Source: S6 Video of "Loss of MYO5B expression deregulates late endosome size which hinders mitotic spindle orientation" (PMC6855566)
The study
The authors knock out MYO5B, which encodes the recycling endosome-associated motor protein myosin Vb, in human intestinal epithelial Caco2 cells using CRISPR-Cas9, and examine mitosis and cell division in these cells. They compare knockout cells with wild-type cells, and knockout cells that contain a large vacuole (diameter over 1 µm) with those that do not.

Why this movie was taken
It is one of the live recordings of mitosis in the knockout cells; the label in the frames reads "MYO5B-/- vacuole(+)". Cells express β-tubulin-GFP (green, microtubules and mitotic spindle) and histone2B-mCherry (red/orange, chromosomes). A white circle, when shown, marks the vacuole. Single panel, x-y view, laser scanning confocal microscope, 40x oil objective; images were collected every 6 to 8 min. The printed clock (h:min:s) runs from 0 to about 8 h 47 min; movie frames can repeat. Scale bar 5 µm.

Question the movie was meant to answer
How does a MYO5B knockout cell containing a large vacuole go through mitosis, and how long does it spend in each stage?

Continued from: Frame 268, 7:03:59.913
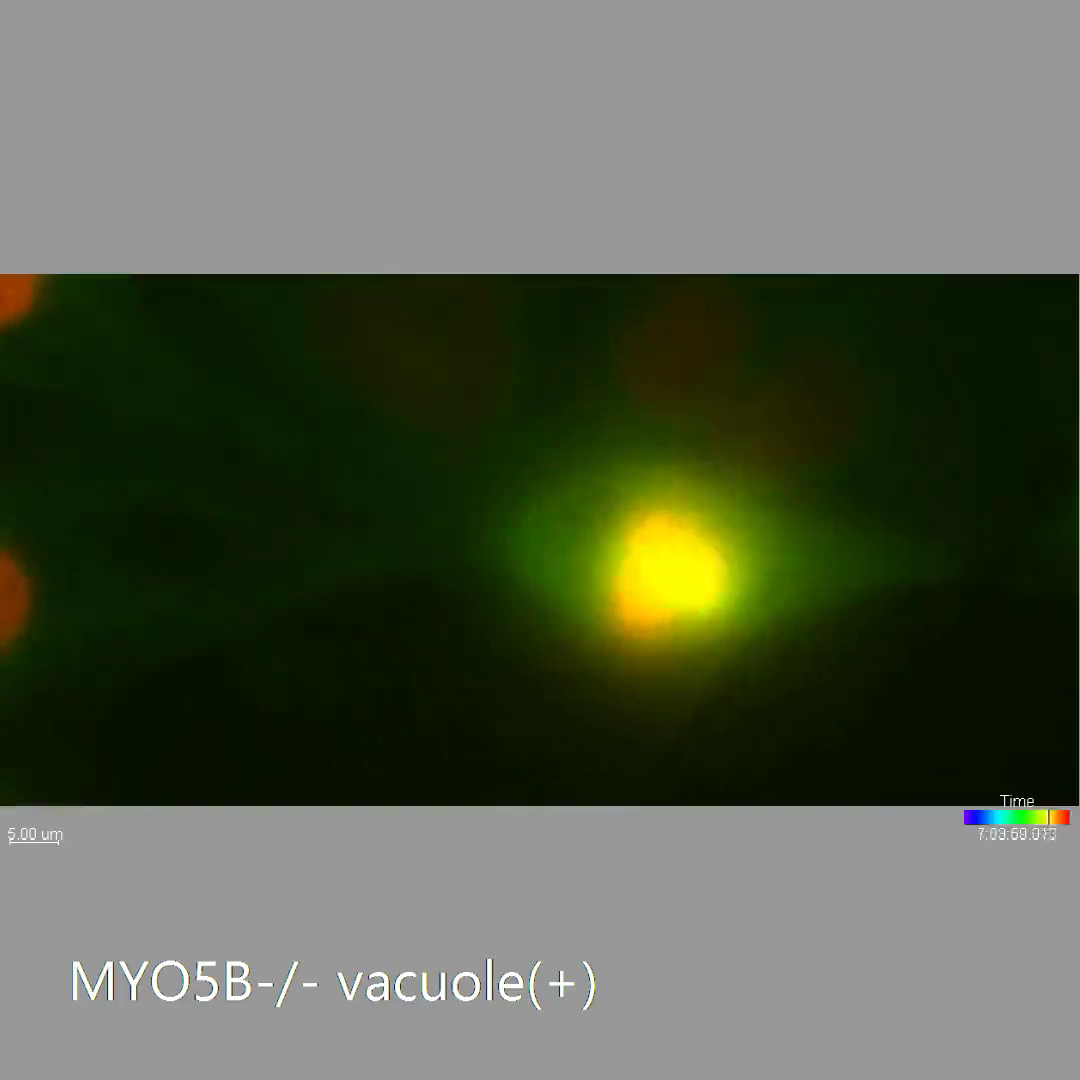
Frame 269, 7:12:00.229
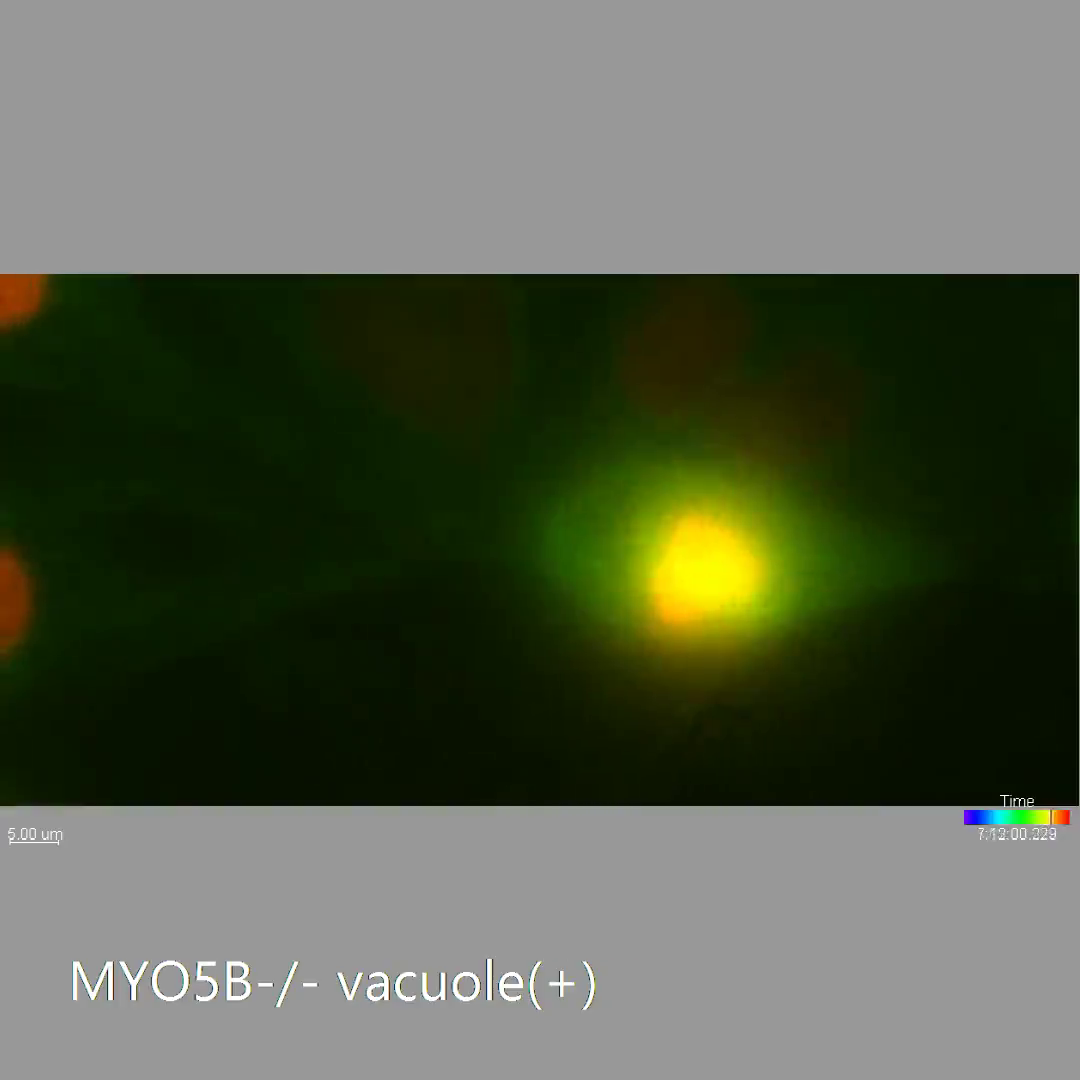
The cell remains in mitotic arrest, now 288–296 minutes after probable envelope breakdown. Its histone2B-mCherry chromosomes are still one condensed mass, with no separated sister sets or furrow, so APC/C-Cdc20 is probably still restrained. The mass also shows no decondensation that would suggest slippage.

β-tubulin-GFP now overlaps the chromosomes more evenly, and no pole reappears beside them. A second separate time point without a visible pole makes a momentary tilt less likely, but a spindle held nearly end-on, a shortened spindle and a collapsed one all still fit. The chromosome mass becomes more compact, about 11 µm in both directions, which argues against chromosomes scattering, at least in this section.

The chromosomes shift another 3–4 µm toward the tapered end, and the trailing cell edge follows by a similar distance while the tapered end and neighbouring nuclei stay nearly still. The cell is therefore probably retracting from one side, perhaps through cortical actomyosin contraction and loss of adhesion, rather than drifting. The vacuole cannot be resolved, so its present influence remains unknown.

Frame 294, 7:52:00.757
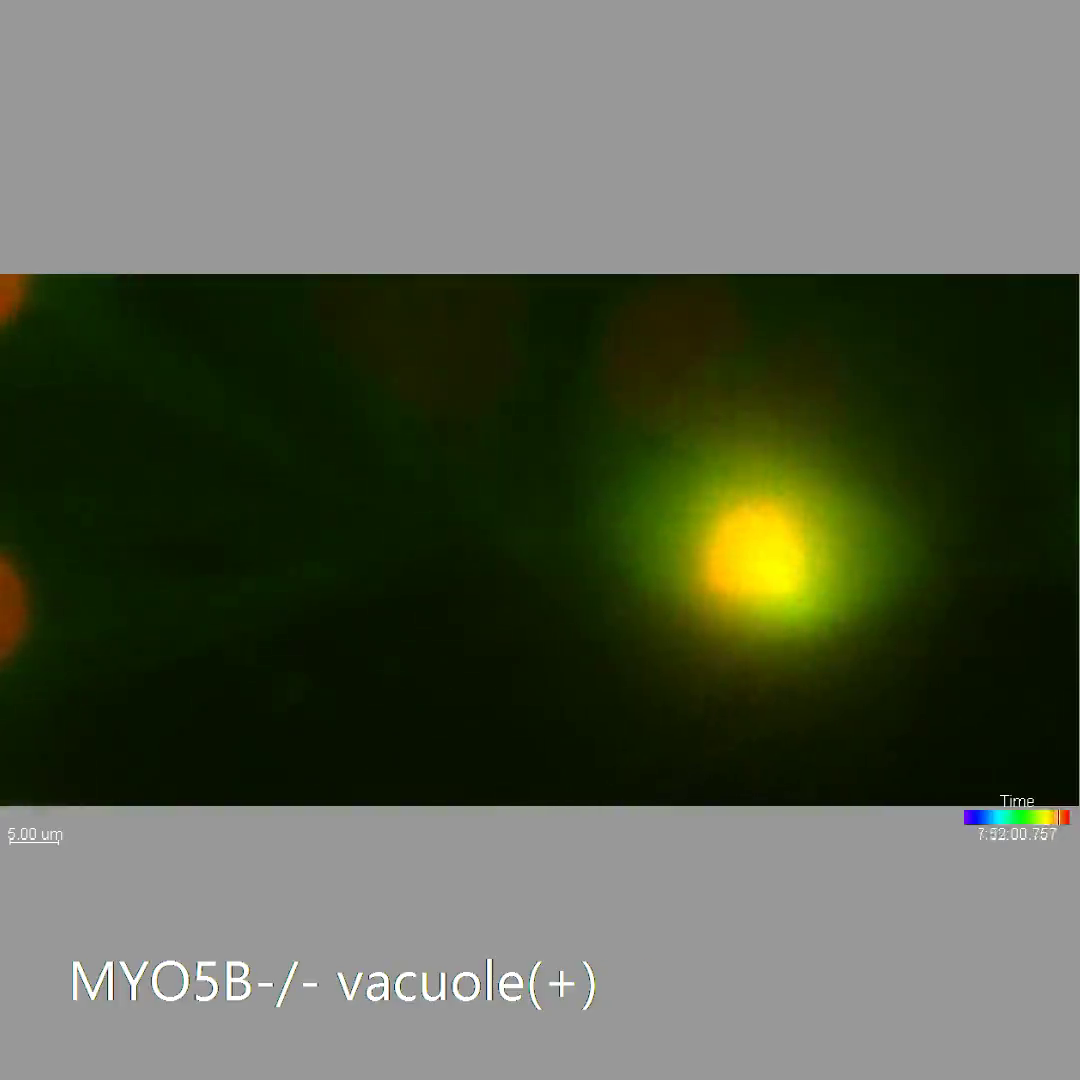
The cell is still arrested without anaphase, now 328–336 minutes after probable envelope breakdown, but its spindle probably has not fully collapsed. From about 7:36, β-tubulin-GFP reappears as a broad focus against the chromosomes on the flank facing the tapered end, and by 7:52 it overlaps them less on the opposite side. This pole-like return favours a tilted spindle turning back into view. With no opposite pole visible, however, a short or monopolar spindle remains possible.

The histone2B-mCherry mass hardly changes, staying about 11 µm across and single, without a furrow or decondensation, so neither anaphase nor slippage is evident. APC/C-Cdc20 is probably still restrained.

The trailing edge advances by roughly 7 µm and the chromosomes by about 6 µm, while the far end stays in place and becomes blunter as the cell body moves into it. Neighbouring nuclei hardly move. The cell is therefore pulling itself together toward its last anchored end and rounding further, probably through cortical actomyosin contraction and release of adhesion behind. The vacuole remains unresolved.

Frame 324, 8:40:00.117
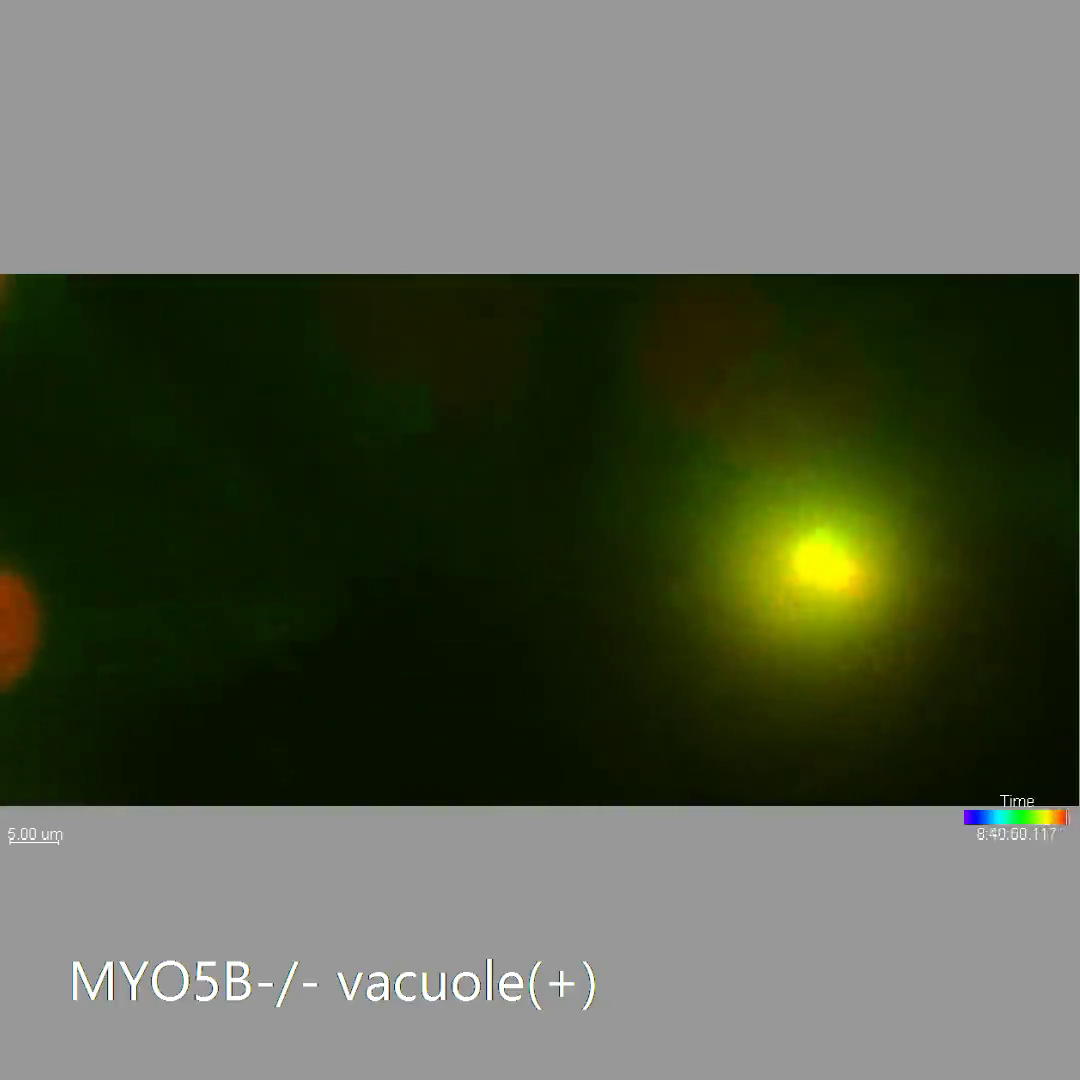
The cell stays arrested, now 376–384 minutes after probable envelope breakdown, and its spindle probably turns side-on once more before the signal blurs. At 8:08 the histone2B-mCherry mass flattens to about 11 by 8 µm, with β-tubulin-GFP on both of its broad flanks, and at 8:16 the stronger tubulin lies on the flank toward the neighbouring nuclei with only a weak counterpart opposite. This fits a bipolar spindle with its plate seen edge-on, rotated from its earlier axis, and argues against complete collapse up to then, although the second pole is faint. By 8:24 tubulin caps the flank toward the neighbours, and only that pole remains clear.

The tapered end is gone by about 8:16, leaving a nearly circular cell. The bright chromosome section then shrinks, to about 9 by 6 µm at 8:32–8:40, and its edges are hazy. A rounded cell carrying the plate out of focus would look like this. Tight compaction at the start of apoptosis is an alternative: in other cells, Mcl-1 is lost slowly over several hours of arrest and acts as a death timer (PMC6120658). However, no blebs or chromatin fragments are visible, so death is not shown. There is also no anaphase, furrow or decondensation. The vacuole remains unresolved.

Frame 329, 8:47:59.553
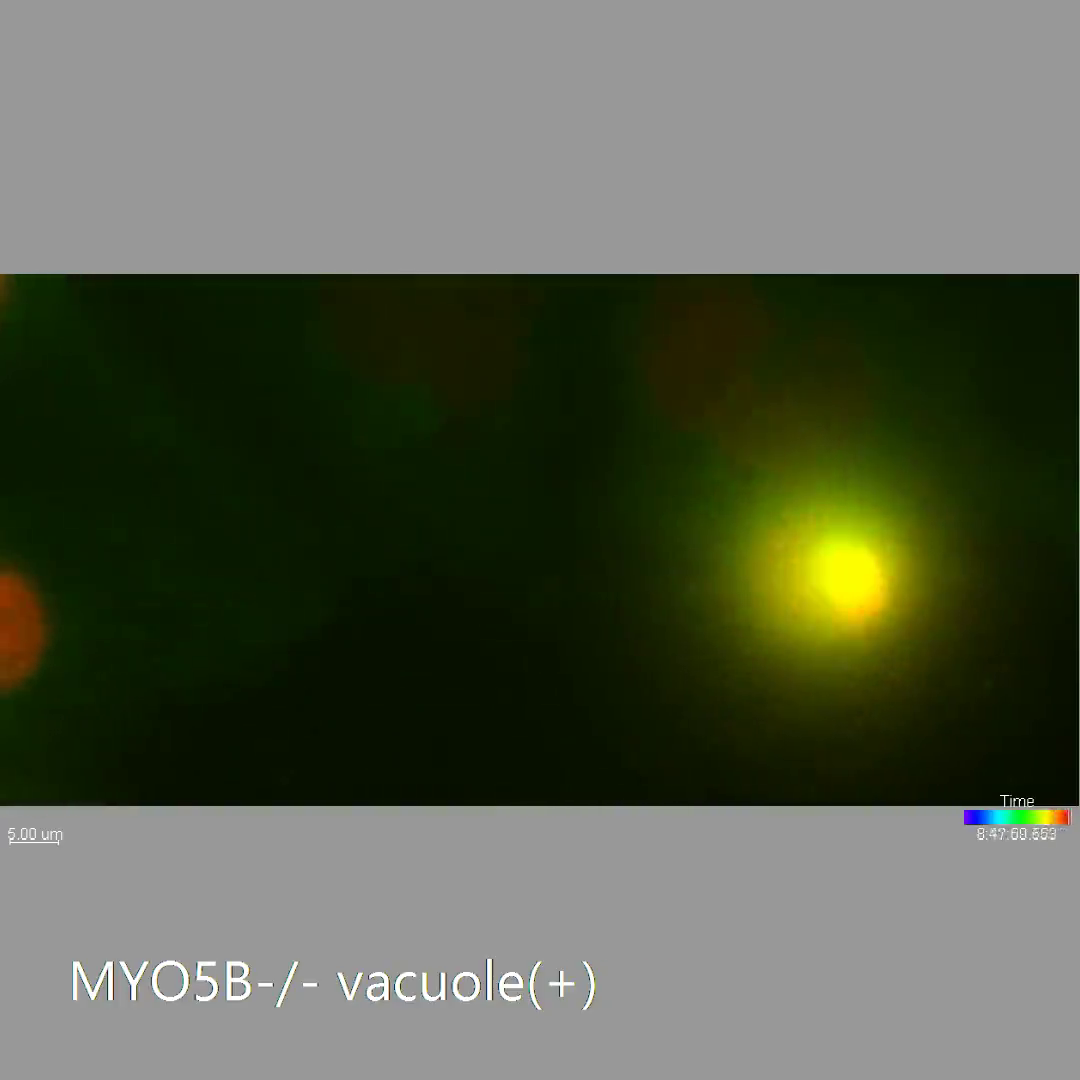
The cell ends the recording without visible division, 384–392 minutes after probable envelope breakdown, with its chromosomes still condensed in one mass. The bright histone2B-mCherry section becomes larger and rounder again, from about 9 by 6 to 10 by 8 µm within one interval. A reversal this quick suggests that the earlier shrinkage was at least partly a change of focus or tilt, and weakens the case for progressive compaction toward death. Death still cannot be excluded, because the recording stops here. The β-tubulin-GFP cap facing the neighbouring nuclei merges into the mass, leaving only a thin histone-rich rim on the opposite flank. The spindle may have turned again or collapsed; saturation and blur hide any poles.

The mass moves about 3 µm away from the neighbouring nuclei, which barely shift, and lies off-centre in the surrounding glow. The rounded cell is probably rolling or loosening from its attachments. No furrow, blebs, fragments or decondensation appear.

Mitotic entry was therefore fast, but stable alignment took more than two hours and anaphase was never seen, so the mitotic time is only a minimum. The vacuole's early obstruction of the spindle is a plausible cause, but one cell cannot separate it from other effects of myosin Vb loss.

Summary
Myosin Vb normally carries recycling endosomes along actin. In this knockout cell, a vacuole probably enlarges from about 5.5 µm at 0:00 to 10 µm by 2:16, pressing into a nucleus that becomes C-shaped. Histone2B-mCherry chromatin coarsens at 2:16, and the nuclear boundary is lost by 2:24. The β-tubulin-GFP spindle then assembles around the vacuole: at 2:56 its two main poles lie about 19 µm apart with the vacuole directly between them, and some chromosomes stay near a pole. Outliers merge by about 3:28 as the spindle moves off the vacuole. A plate-like mass on a bipolar spindle exists by 4:16, but stragglers keep appearing until 4:40 and none is visible from 4:48. Sister chromatids never visibly separate. The spindle checkpoint probably keeps APC/C-Cdc20 restrained while the spindle repeatedly tilts, with no separate pole visible at 7:04–7:12 and a probable bipolar, side-on view again at 8:08–8:16. The cell pulls toward its last anchored end and is nearly circular by 8:16. Its bright chromosome section shrinks by 8:40 and enlarges again at 8:48, so focus or tilt explains at least part of this, and death is not shown.

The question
The movie answers this partly. Mitotic entry is quick: probable prophase is caught only at 2:16, and the envelope breaks down by 2:24. Prometaphase lasts about 1.9 hours to the first plate-like mass without a visible straggler (4:16), and about 2.4 hours until stragglers stop appearing (4:48). A metaphase-like arrest follows for up to 4 hours (4:48–8:48), although after about 5:30 tilt makes its alignment uncertain. Anaphase, telophase and cytokinesis are never seen, so the total of 384–392 minutes after envelope breakdown is a minimum. In the study's companion recordings, two other vacuole-containing knockout cells do reach anaphase, about 1 hour and about 2.8 hours after envelope breakdown, and a knockout cell without a vacuole takes about 1.1 hours. A vacuole therefore does not by itself prevent anaphase. Here its position between the poles fits obstruction, but one cell cannot show cause, and phototoxicity could contribute.

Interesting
1. The nucleus wraps around the vacuole, and the early spindle then has to curve around it. The vacuole between the poles might impair chromosome capture more than vacuole size alone. Confidence in the geometry is high, in the consequence low. 3D kinetochore imaging, or puncturing the vacuole before mitosis, could test it.

2. A third β-tubulin-GFP focus appears around 3:12 and is gone by 3:28, and chromosomes keep slipping to the poles for another hour. A transient extra pole could create faulty attachments and delay alignment. Confidence is low to moderate, because tilt could mimic it. Z-stacks with centrin and pericentrin markers would test it, and HSET inhibition would test clustering.

3. The cell stays elongated long into mitosis, about 43 µm near 5:00 and 37 µm at 6:00, and becomes nearly circular only by 8:16. Faulty adhesion-receptor recycling might delay rounding and spindle positioning. Confidence in late rounding is high, in the mechanism low. Integrin and Rab11 imaging and MYO5B rescue would test it, and a caspase reporter with longer recording would show whether the cell dies, slips or divides.

